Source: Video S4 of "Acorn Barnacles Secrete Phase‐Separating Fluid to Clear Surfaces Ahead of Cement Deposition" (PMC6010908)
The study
The authors rear acorn barnacles (Amphibalanus amphitrite) on glass-bottomed dishes and image the underside of live animals by confocal microscopy, with several fluorescent probes, to follow the chemistry at the attachment surface during growth and molting.

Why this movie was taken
It follows the basal growth zone of one juvenile (barnacle #3, 2 weeks after metamorphosis) kept in artificial seawater with the probes. Blue: DAPI, nucleic acid (cuticle and ducts also autofluoresce in this channel). Green: Bodipy 493/503, neutral lipid. Orange: Alexa Fluor 647 NHS, described as a primary amide or amine probe and used to show protein. Magenta: CellROX orange, reactive oxygen species. Single panel, 60× objective, frame 210.35 µm wide (about 0.41 µm per pixel), one frame every 15 min for 24 h (97 frames). No clock or scale bar is printed. The first frame appears to show the surrounding surface with biofilm at upper left and the barnacle at lower right, its leading edge running diagonally between them. Whether frames are single planes or projections is not stated.

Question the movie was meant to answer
Where and when do lipid, protein and reactive oxygen species signals appear or change at the barnacle's edge, under its base and on the nearby surface?

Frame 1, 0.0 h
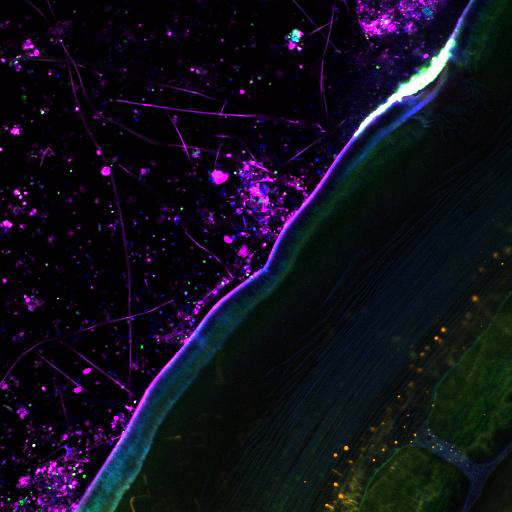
The growth zone of a juvenile barnacle is seen from below, where animal, glass and biofilm meet. Barnacles widen their base by cycles of cuticle growth and molting: epithelium behind the rim makes new cuticle, the margin expands outward, and adhesive is delivered beneath it. Because the margin must displace water and microbes to bond, the probes ask when lipid, protein and reactive oxygen species (ROS) appear there.

At the start, the margin is a continuous, gently scalloped cuticular border. CellROX signal traces its outermost lip, so oxidative chemistry is probably concentrated where the animal meets the biofilm, although dye binding to cuticle could contribute. Behind the lip runs a band with DAPI-channel signal, likely partly cuticle autofluorescence, and some Bodipy. One stretch of edge is saturated in several channels; it could be a lipid-containing secretion or trapped biofilm. Farther in, fine striations run roughly parallel to the margin, probably cuticle folds or successive growth lines. NHS-labelled protein spots sit deeper, beside weakly Bodipy-positive lobes separated by a branching partition, perhaps tissue compartments or ducts.

Outside, CellROX-positive clusters and long filaments show an established biofilm reaching the edge, with no broad cleared strip. One frame cannot show whether the margin is advancing or resting between molts.

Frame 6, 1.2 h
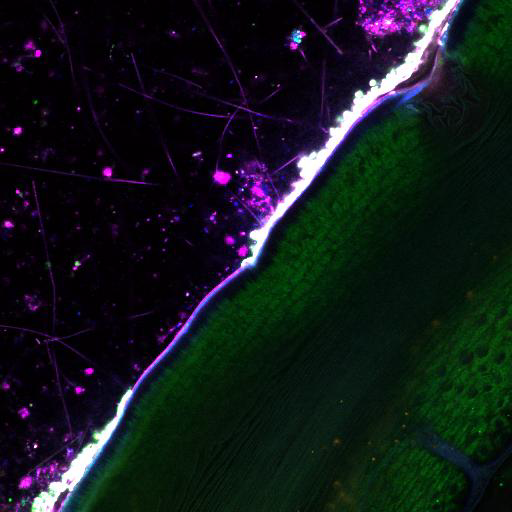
The barnacle is releasing fluid along its margin, which settles the earlier uncertainty: the saturated stretch is a spreading secretion, not trapped biofilm. Its front creeps fairly steadily along the lip, covering about 70 µm in 1.25 h to reach the notch, while a second stretch appears at 0.8 h farther along and extends back toward it, leaving bare margin between them. Two separated stretches suggest more than one release site, or fluid welling up from beneath. The beaded outer face suggests a fluid that does not mix with seawater. Bodipy fringes support lipid, but saturation hides the relative amounts of lipid, protein and ROS.

The cuticular lip also moves outward by a few micrometres, and fluid now covers some biofilm at the edge; killing or detachment is not yet shown. Behind the first stretch, a gap opens beside wrinkled cuticle, perhaps an outlet.

The Bodipy signal in the tissue jumps at 1.2 h as NHS-labelled spots fade, probably a focal shift rather than sudden lipid production.

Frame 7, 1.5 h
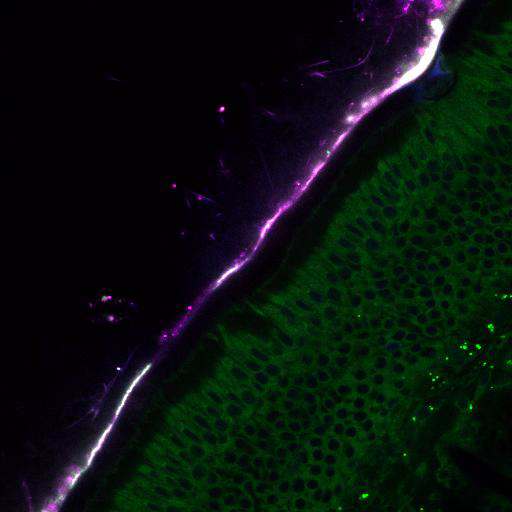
The barnacle's growth epithelium is now exposed to view, because the focus has moved off the glass and up into the animal: biofilm on the dish largely drops out of view, and a sheet of cells replaces the striated cuticle. The apparent thinning of the secretion is therefore not evidence that it was lost; the fluid probably lies thickest against the glass.

Bodipy stains the cytoplasm and its membranes, leaving nuclei as dark ovals with little DAPI, as expected if living cells exclude the dye. Cells facing the margin are tall and aligned toward it, while those farther in are rounder, a shape suited to a front row secreting new cuticle. A weakly stained band, roughly 20 µm wide, separates them from the lip; it could be cuticle, or a space opened before molting. Deeper Bodipy-bright droplets are probably stored lipid, but no route to the margin is visible.

CellROX still marks the lip, and bright secretion remains in separate stretches.

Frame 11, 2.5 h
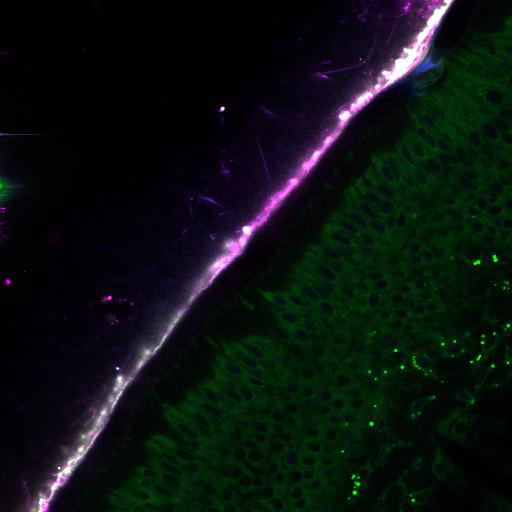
The barnacle's margin is now coated almost end to end, as the separate stretches of secretion have merged. The later stretch crosses the remaining gap within about 15 to 30 minutes, and by 2.5 h a thicker layer covers the lip. Bright globules along its outer face enlarge, and one appears near the old notch at 2.2 h and then stays put. This supports a fluid that does not mix with seawater, although each globule could be a local release or pooled fluid.

Composition seems uneven: the middle of the margin is mainly CellROX-positive, while the globules and end stretches carry several signals. Oxidants may therefore accompany the fluid, though dye binding remains possible. The lip advances 2–4 µm in places and its scallops straighten, probably as cuticle unfolds. Nearby biofilm filaments stay in place, so no clearing is visible yet.

Behind the margin, nuclei blur and more lipid droplets appear closer to the front, probably because focus is still drifting deeper. Lipid transport to the lip is not shown.

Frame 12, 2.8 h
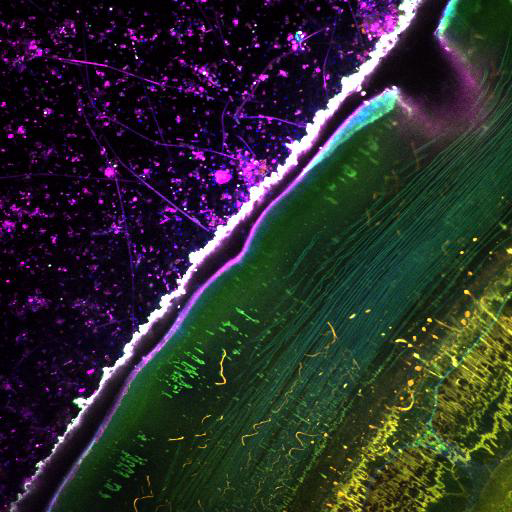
The barnacle's secretion now lies ahead of its cuticle. With focus back near the glass, biofilm and cuticle striations reappear, and a continuous beaded band of secretion stands ahead of the CellROX-lined lip, across a clear strip about 5-7 µm wide. The lip is roughly where the margin was at 2.5 h, so clear material has probably pushed the band outward, though the focal change may exaggerate the step. The dark strip between them is continuous with a deep cleft at the old gap, flanked by DAPI- and Bodipy-positive cuticle. That strengthens the case for an outlet there, and a stained phase collecting at the front of a clear fluid would fit.

Biofilm filaments stop at the band and none show in the strip, the first sign of clearing; removal, dissolution or quenching are not distinguished.

Under the base, NHS-labelled protein appears as wavy threads and, with Bodipy, in the deeper lobes. Its return confirms that the earlier fading was focal, and the 2–4 µm lip advance reported at 2.5 h may have been partly focal too.

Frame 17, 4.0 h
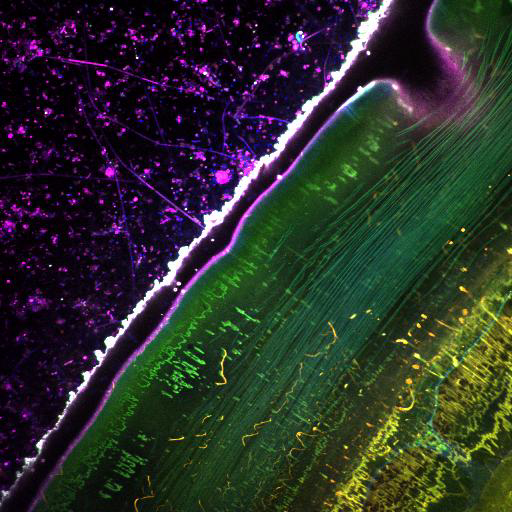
The barnacle is now widening its base by sliding cuticle outward over deposits that stay on the glass. With focus steady, the cuticular lip advances roughly 5–6 µm in 1.25 h, and the striations behind it move the same way at about 4–5 µm/h. NHS-positive spots lying among the striations travel outward too, while the wavy NHS-labelled threads and Bodipy streaks do not move. The threads are therefore bonded to the glass, and much of the new margin probably comes from folded cuticle being paid out from behind, not from growth at the rim alone. The secretion band moves ahead slightly faster than the lip, about 6–7 µm, so the clear strip travels with the margin and widens a little.

Biofilm filaments and a CellROX-positive cluster shorten as the band reaches them and do not reappear behind it, strengthening the case for clearing, whether by lifting, dissolution or quenching. Small droplets are left in the strip and hold their place on the glass as the lip approaches.

From about 3.2 h, a wrinkled Bodipy-positive line forms behind the lip and extends along the margin, probably new cuticle settling against the glass or lipid trapped beneath it. The cleft narrows and its bright flank thins, perhaps as folded cuticle spreads; it could be a closing indentation rather than an outlet.

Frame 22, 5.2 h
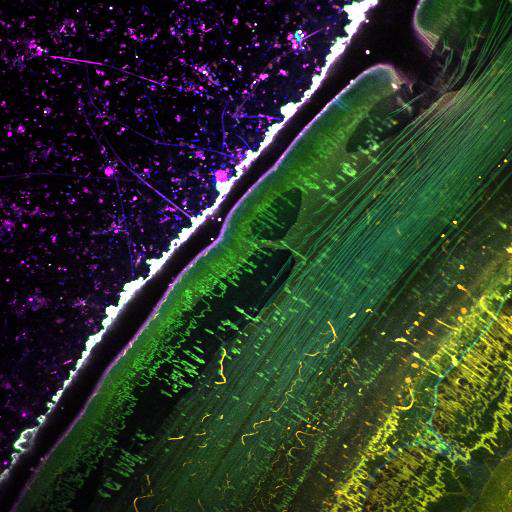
The barnacle's underside is reorganizing between the advancing lip and the older base, while cuticle striations keep sliding outward at roughly 3–5 µm/h past anchored deposits. A sharp-edged, lens-shaped patch loses its diffuse Bodipy signal: only hinted at by 4.2 h, it is about 70 µm long at 4.5 h. It lengthens by 4.8 h, pauses, then by 5.2 h runs far along the margin, with separate patches beside the scallop and near the cleft. Abrupt, smooth boundaries suggest a contact change: new cuticle pressing onto the glass and squeezing out stained fluid, or lifting away over unstained fluid. Bodipy-positive streaks keep their positions inside the patches, so they are probably lipid deposits left on the glass, favouring trapped lipid over the new-cuticle reading of the wrinkled line.

The lip advances another 5 µm, overrunning small droplets, while the secretion band shortens another filament and reaches the CellROX-positive cluster. CellROX weakens along the lip and in the cleft, where wrinkled cuticle emerges; lower oxidation, dye loss or a slight focal change could explain this.

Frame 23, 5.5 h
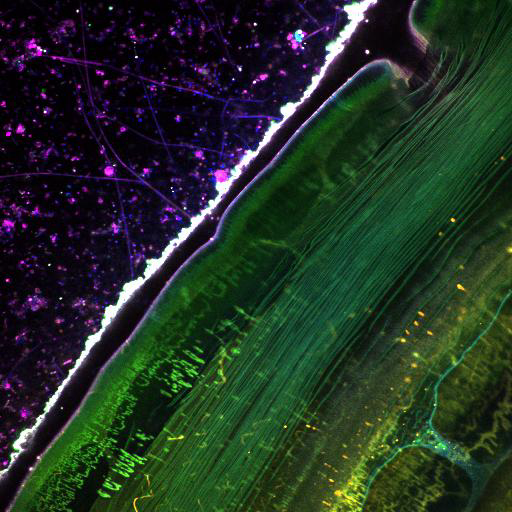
The barnacle keeps pushing its cuticular lip outward while the secretion ahead of it briefly lags. The lip moves about 1.5 µm in 15 min, while the saturated band shifts by less than 0.5 µm, so the clear strip narrows by roughly 1 µm. The band may be held up against the biofilm while cuticle keeps expanding, but a slight focal shift into the animal could contribute to so small a difference.

That shift explains most changes beneath the base: NHS-labelled threads fade, cuticle striations sharpen, and Bodipy-positive streaks blur nearer the cleft. There the patch boundaries disappear with the streaks, placing both in a thin layer near the glass, rather than showing that the patches refilled. Farther along the margin, still in focus, the streaks keep their positions beside a persistent dark patch, supporting anchored deposits.

Deeper, the partition resolves into fine DAPI-channel lines meeting at a broad junction, now more suggestive of a duct network than a simple tissue boundary. In this species, capillaries from the cement glands are thought to end at ducts at the substrate interface [PMC4619306]. No flow through the network, or link to the margin, is visible here.

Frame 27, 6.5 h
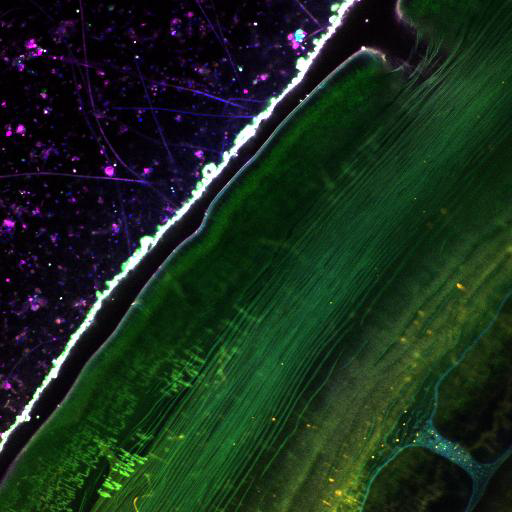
The barnacle keeps driving its secretion front into the biofilm: the band advances about 7 µm in an hour and the cuticular lip about 6–7 µm. The lag suggested at 5.5 h was therefore brief at most. The clear strip persists, so fluid between lip and band may transmit the push, though fresh release could also drive it.

The CellROX-positive cluster at the front is overtaken by the band, shrinking step by step until gone by 6.5 h, with no matching body left behind. It was probably engulfed, but its signal could be masked by the saturated band. Rounded globules, some dark-cored, appear along the front from 6.0 h, including one near the cluster's former site; they may be droplets enclosing unstained fluid or debris. Nearby biofilm filaments change orientation from 6.2 h, perhaps being lifted or dragged.

A droplet beside the cleft stays put until the scallop tip reaches it, confirming real cuticle advance. Fading Bodipy streaks and NHS-labelled spots probably reflect focus moving deeper, not loss.

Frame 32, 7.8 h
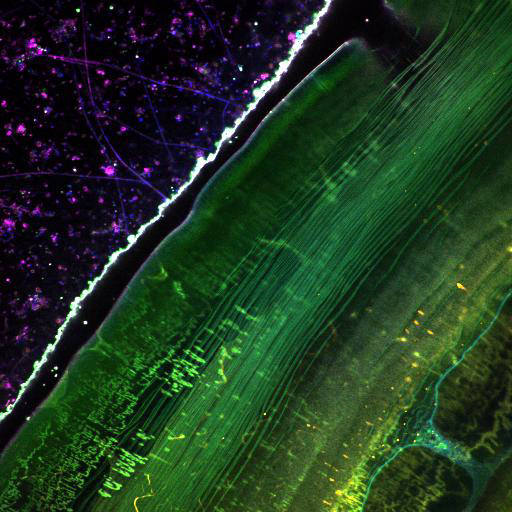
The barnacle keeps expanding as a coordinated front: the cuticular lip and the secretion band each advance about 6–7 µm in 1.25 h, so the clear strip between them is preserved. Behind the lip, the bundle of striations slides outward by roughly 4–5 µm and uncovers more of the older base at its inner edge. The notch in the lip also becomes shallower; both suggest that folded cuticle is being drawn out.

Secretion behaves as a fluid that both absorbs and leaves material. The dark-cored globule barely moves as the band catches up, then merges with it by 7.2 h. Isolated droplets now lie in the strip where the band stood at 6.5 h, so the moving front probably sheds them. Later overrun by the lip, such droplets could seed the Bodipy-positive deposits under the base, though no conversion is visible.

Biofilm is still being displaced: a filament touching the band disappears around 7.2 h, another bends near the front, and a stationary cluster is being reached. From 7.0 h, focus returns toward the glass and Bodipy streaks and NHS-labelled spots reappear in their former places, confirming that they had not been lost.

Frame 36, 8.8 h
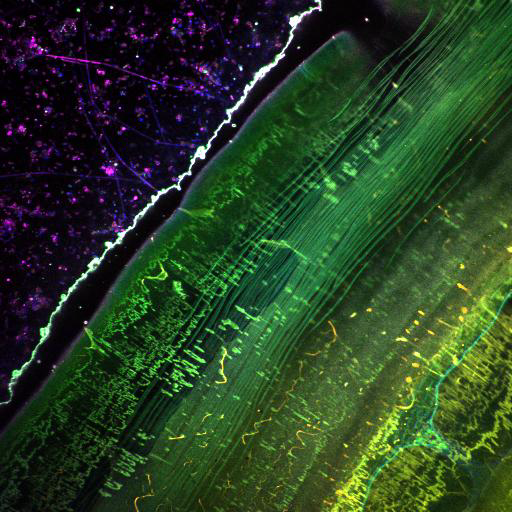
The barnacle is laying down its underside trail as it grows: the cuticular lip advances about 5–6 µm in the hour, drawing lipid-rich deposits behind it. A forked Bodipy-positive deposit keeps its inner branches in place while its tip extends outward with the lip, and by 8.8 h a similar streak trails from the notch. Older streaks, also aligned with the direction of advance, may have formed this way.

The lip reaches one stationary droplet beside the forked tip and begins covering others. New droplets remain in the clear strip where the secretion band stood earlier, strengthening the case for shedding.

The band moves outward about 4 µm over much of its length, but lags near the notch. It becomes thinner and more sinuous, perhaps because biofilm pins it unevenly or the fluid is stretching.

The Bodipy meshwork sharpens widely alongside NHS-labelled threads, so refocusing toward the glass explains much of its apparent spread; new deposition is demonstrable only near the lip.

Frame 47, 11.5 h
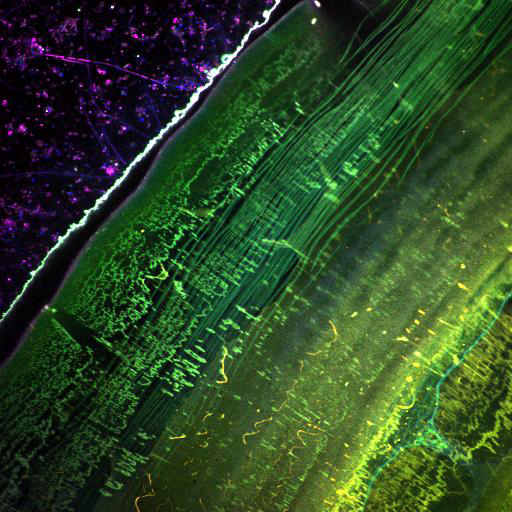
The barnacle is turning newly covered glass into attached base. The cuticular lip advances about 18 µm in 2.75 h, its fastest stretch so far, and a Bodipy-positive network now lies where clear strip stood at 8.8 h. Because the network is on new ground, this is deposition, not just refocusing. It appears several micrometres behind a smooth zone at the lip, so lipid-rich fluid may be breaking up as cuticle settles. Farther in, the striation bundle slides outward by roughly 12 µm, crossing fixed Bodipy deposits and the dark patch left at 5.2 h, so cuticle moves over material that stays on the glass.

A droplet is nudged outward about 5 µm, passes under the lip near 10.0 h, then stays fixed: direct evidence that shed material becomes trapped beneath the base.

The notch streak is likewise left in place, while the forked deposit's tip rides with the lip, with a sharp Bodipy-poor wedge behind it from 10.0 h. The 8.8 h idea that such tips draw out lipid streaks therefore needs revising; a lodged particle may be propping up or scraping beneath the cuticle.

The secretion band straightens as its lagging section catches up, overtaking clusters and shortening biofilm filaments; its clear strip narrows toward the cleft.

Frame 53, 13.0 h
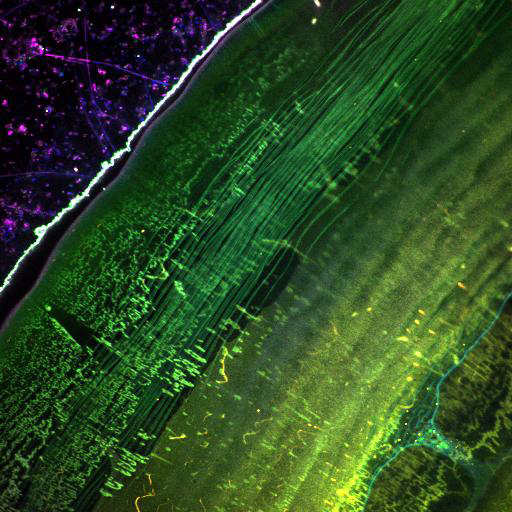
The barnacle keeps widening its base, leaving adhered material on the glass while the rim slides past. The cuticular lip advances roughly 9 µm in 1.5 h, and the secretion band about 7–9 µm, so the clear strip thins to a few micrometres along much of the margin. The droplet at the forked deposit's tip, which rode with the lip before, now stays fixed as the lip passes over it. It has probably bonded to the glass, ending any propping or scraping; the Bodipy-poor wedge behind it persists but shortens.

The band reaches a stationary CellROX-positive cluster by 12.2 h and erases it by 12.8 h, again without showing whether it is engulfed or masked. A small droplet then remains in the clear strip nearby.

Inside, the striations keep sliding outward past stationary deposits, and from about 12.2 h they uncover a dark lens at their inner edge. Its rounded end lies within about 1 µm of the patch that formed at 4.5–5.2 h. The lens is therefore the same patch, fixed against the glass and re-exposed as cuticle slides off it, not a new separation of cuticle from tissue. It also shows that unstained areas of the interface can persist for hours. The fading Bodipy network and NHS-labelled threads indicate that focus is moving deeper.

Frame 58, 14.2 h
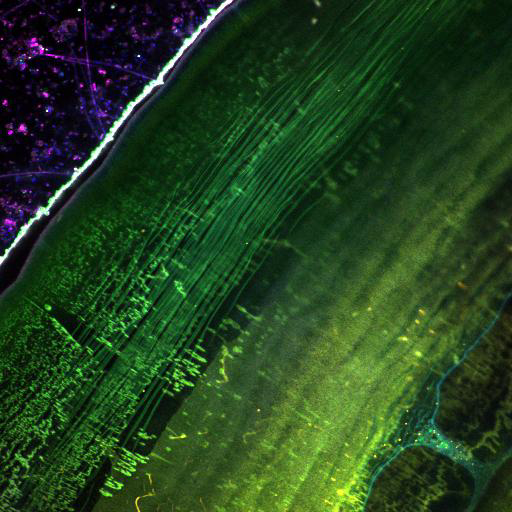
The barnacle's margin keeps advancing, now behind a heavier front: the cuticular lip gains roughly 8 µm in 1.25 h and the secretion band 6–9 µm, so a narrow clear strip persists. Globules appear along the band from 13.2 h, then merge into a thicker, smoother front by 14.0 h. Fresh secretion or material swept up from the biofilm could explain this; saturation hides which probe increased.

The front shortens another filament and reaches a stationary bright particle. Small droplets appear in the strip around 13.5 h without moving outward, and the lip overtakes them by 14.0 h.

Cuticle striations keep sliding outward past fixed Bodipy deposits, uncovering more of the dark patch formed at 4.5–5.2 h. Its outline stays in place while the striations leave it, which supports cuticle sliding over an anchored interface. The bonded droplet stays put while a faint line now extends from it toward the lip, perhaps a groove in the sliding cuticle. Fading of the Bodipy network and NHS-labelled protein may still be focal, although nearby biofilm stays sharp, so local lifting is possible.

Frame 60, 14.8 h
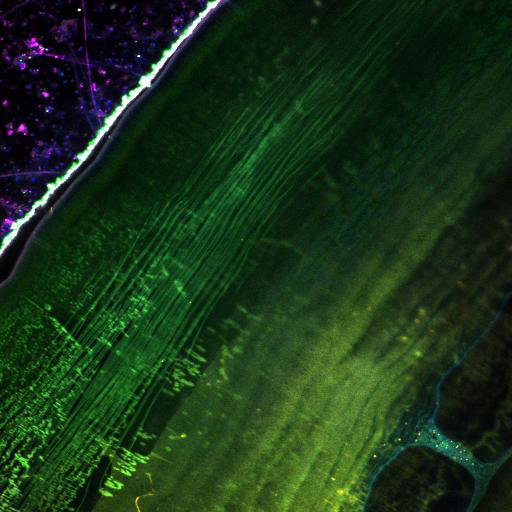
The barnacle keeps extending its margin at roughly 5–7 µm/h: the lip gains about 3 µm in half an hour and the secretion band 2–3 µm. The front is shedding fluid: a bulge on the band's inner face at 14.2 h becomes a separate droplet in the clear strip by 14.5 h, then stays fixed on the glass as the lip reaches it. This directly supports the shedding inferred earlier. The front also becomes lumpier, with Bodipy-rimmed globules on its outer face, perhaps as fluid beads up or accumulates material from the filaments it shortens.

Beneath the base, a bright speck among the cuticle striations moves outward about 2.5 µm, nearly keeping pace with the lip, while the bonded droplet and large Bodipy deposits stay put. This strengthens the case for cuticle sliding over anchored material. A Bodipy- and NHS-poor region spreads near the ducts; tissue retraction is possible, but fading deposits, threads and spots suggest that focus is still drifting deeper.

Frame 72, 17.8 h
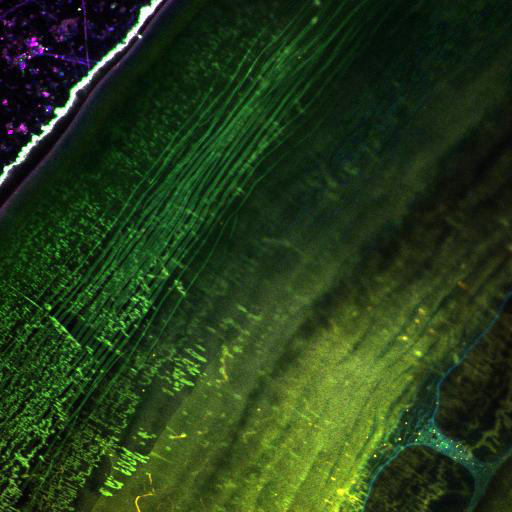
The barnacle keeps widening its base: the cuticular lip advances about 16–17 µm in 3 h and the secretion band about 18–19 µm, so the clear strip, only 2–3 µm wide at 14.8 h, begins to reopen. The front consumes biofilm only on contact, shortening two filaments and erasing a CellROX-positive cluster. At 17.2 h it bulges around a dark core, and the bulge is gone by 17.8 h, probably engulfment and fusion by a fluid, though enclosed secretion is possible.

Behind the lip, fine Bodipy-positive deposits spread along the margin onto newly covered glass, trailing a smooth zone; lipid-rich fluid probably breaks up as cuticle settles. The striations move outward past fixed deposits while the bonded droplet's line lengthens toward the rim, strongly supporting cuticle sliding over anchored material and a groove cut by the droplet.

Near the ducts, the Bodipy- and NHS-poor zone widens although ducts and glass-side deposits stay sharp. Its outer edge moves outward at roughly 6 µm/h, close to the pace of the striations and lip. Focal drift, favoured at 14.8 h, now explains this less well; the edge is more likely the trailing border of a stained tissue or cuticle layer travelling with the growing base.

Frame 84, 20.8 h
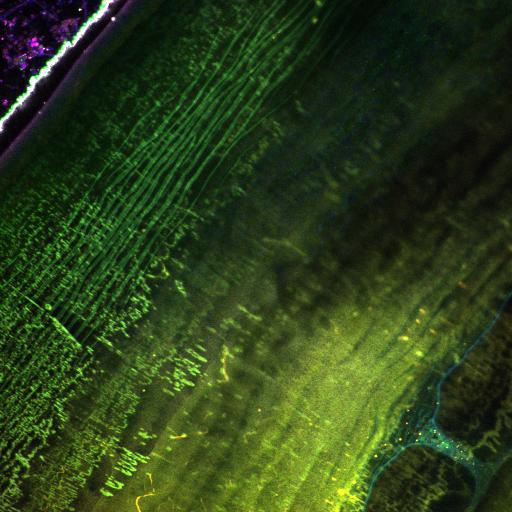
The barnacle is still widening its base, but more slowly: the cuticular lip advances about 13 µm in 3 h, roughly 4.5 µm/h against 5.5 µm/h before, while the secretion band gains about 15–16 µm and the clear strip widens to 5–7 µm. The front swells around material at 18.2–18.8 h and forms a dark-cored globule near 19.8 h, but is thin and even by 20.8 h. These swellings are therefore transient, consistent with engulfment followed by spreading, while droplets appear in the strip behind.

The striation bundle slides outward by roughly 12 µm past fixed Bodipy-positive deposits and the bonded droplet. Deposits emerge clearly at its inner edge, and its lines look more separate with less diffuse Bodipy between them, suggesting folds are opening. Fresh deposits again trail the lip behind a smooth zone.

Nearer the ducts, the lobed boundary of the Bodipy- and NHS-poor zone advances as one front, about 15–19 µm in 3 h, while ducts and deposits stay sharp. A whole edge of a tissue or cuticle layer is therefore moving toward the rim. Separation before molting is one possible cause, though no shed cuticle is visible.

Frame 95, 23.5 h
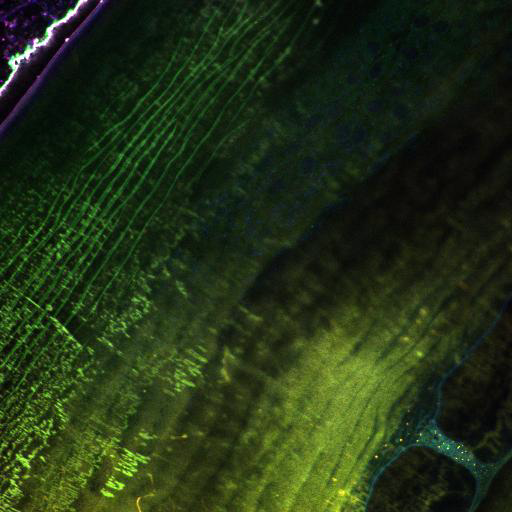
The barnacle's growth is slowing: the cuticular lip advances only about 9 µm in 2.75 h, roughly 3 µm/h against 4–5 µm/h before, and the secretion band about 8–10 µm, keeping the clear strip. The front still processes material, swelling at 21.8 h, subsiding by 22.5 h and forming dark-cored lobes by 23.0 h.

Cuticle striations fan apart, slide outward and run into the area beside the bonded droplet, which stays put with its groove. Wider spacing and weaker Bodipy between lines suggest folds are being used up, which could limit expansion, though a pre-molt pause is also possible.

Toward the ducts, the edge of the Bodipy- and NHS-poor zone advances another 4–10 µm and, along much of its length, comes to rest between about 21.8 and 22.5 h. It now forms a continuous scalloped border with a thin DAPI-channel rim, facing a sheet of dim, nucleus-sized ovals. The border halts before the deposits blur, so it is probably a real tissue or cuticle edge, and its stopping as the lip slows suggests that the two movements are linked. Late fading of deposits and NHS threads is probably focal, and no molt is visible.

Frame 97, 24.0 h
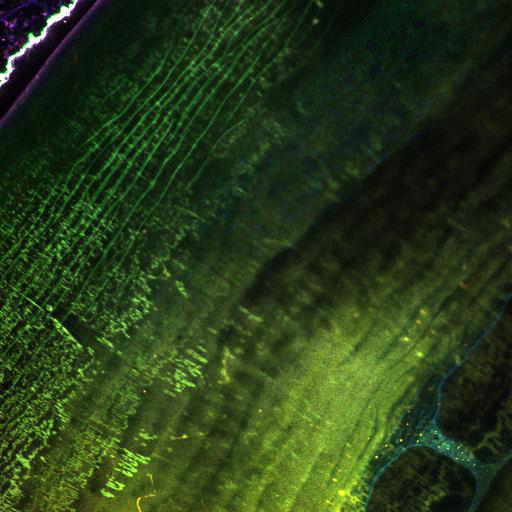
The barnacle ends the recording still growing, but slowly: the cuticular lip moves out only about 1–1.5 µm in half an hour, while the secretion band gains about 2 µm, so the clear strip stays open. That is roughly 2–3 µm/h for the lip, so the slowing seen at 23.5 h continues, and the idea that opened folds now limit expansion remains possible, as does a pause before molting. A bright droplet fixed on the glass disappears at 23.8 h as the lip reaches it, the last sign that the rim still overruns shed material. The lobed front becomes more uniformly saturated across channels, as if accumulated material is again spreading along it, though saturation hides its composition.

The striations creep outward by 1–2 µm past the fixed bonded droplet, consistent with continued cuticle sliding. Fine Bodipy-positive deposits sharpen between them as the deeper nucleus-sized ovals fade, so focus has returned toward the glass, confirming that the recent loss was focal. That shift may also explain the clearer Bodipy-poor wedge at the droplet.

The scalloped border toward the ducts persists in place through the refocusing, supporting a real tissue or cuticle edge. No cuticle is shed, so a link to molting remains unproven.

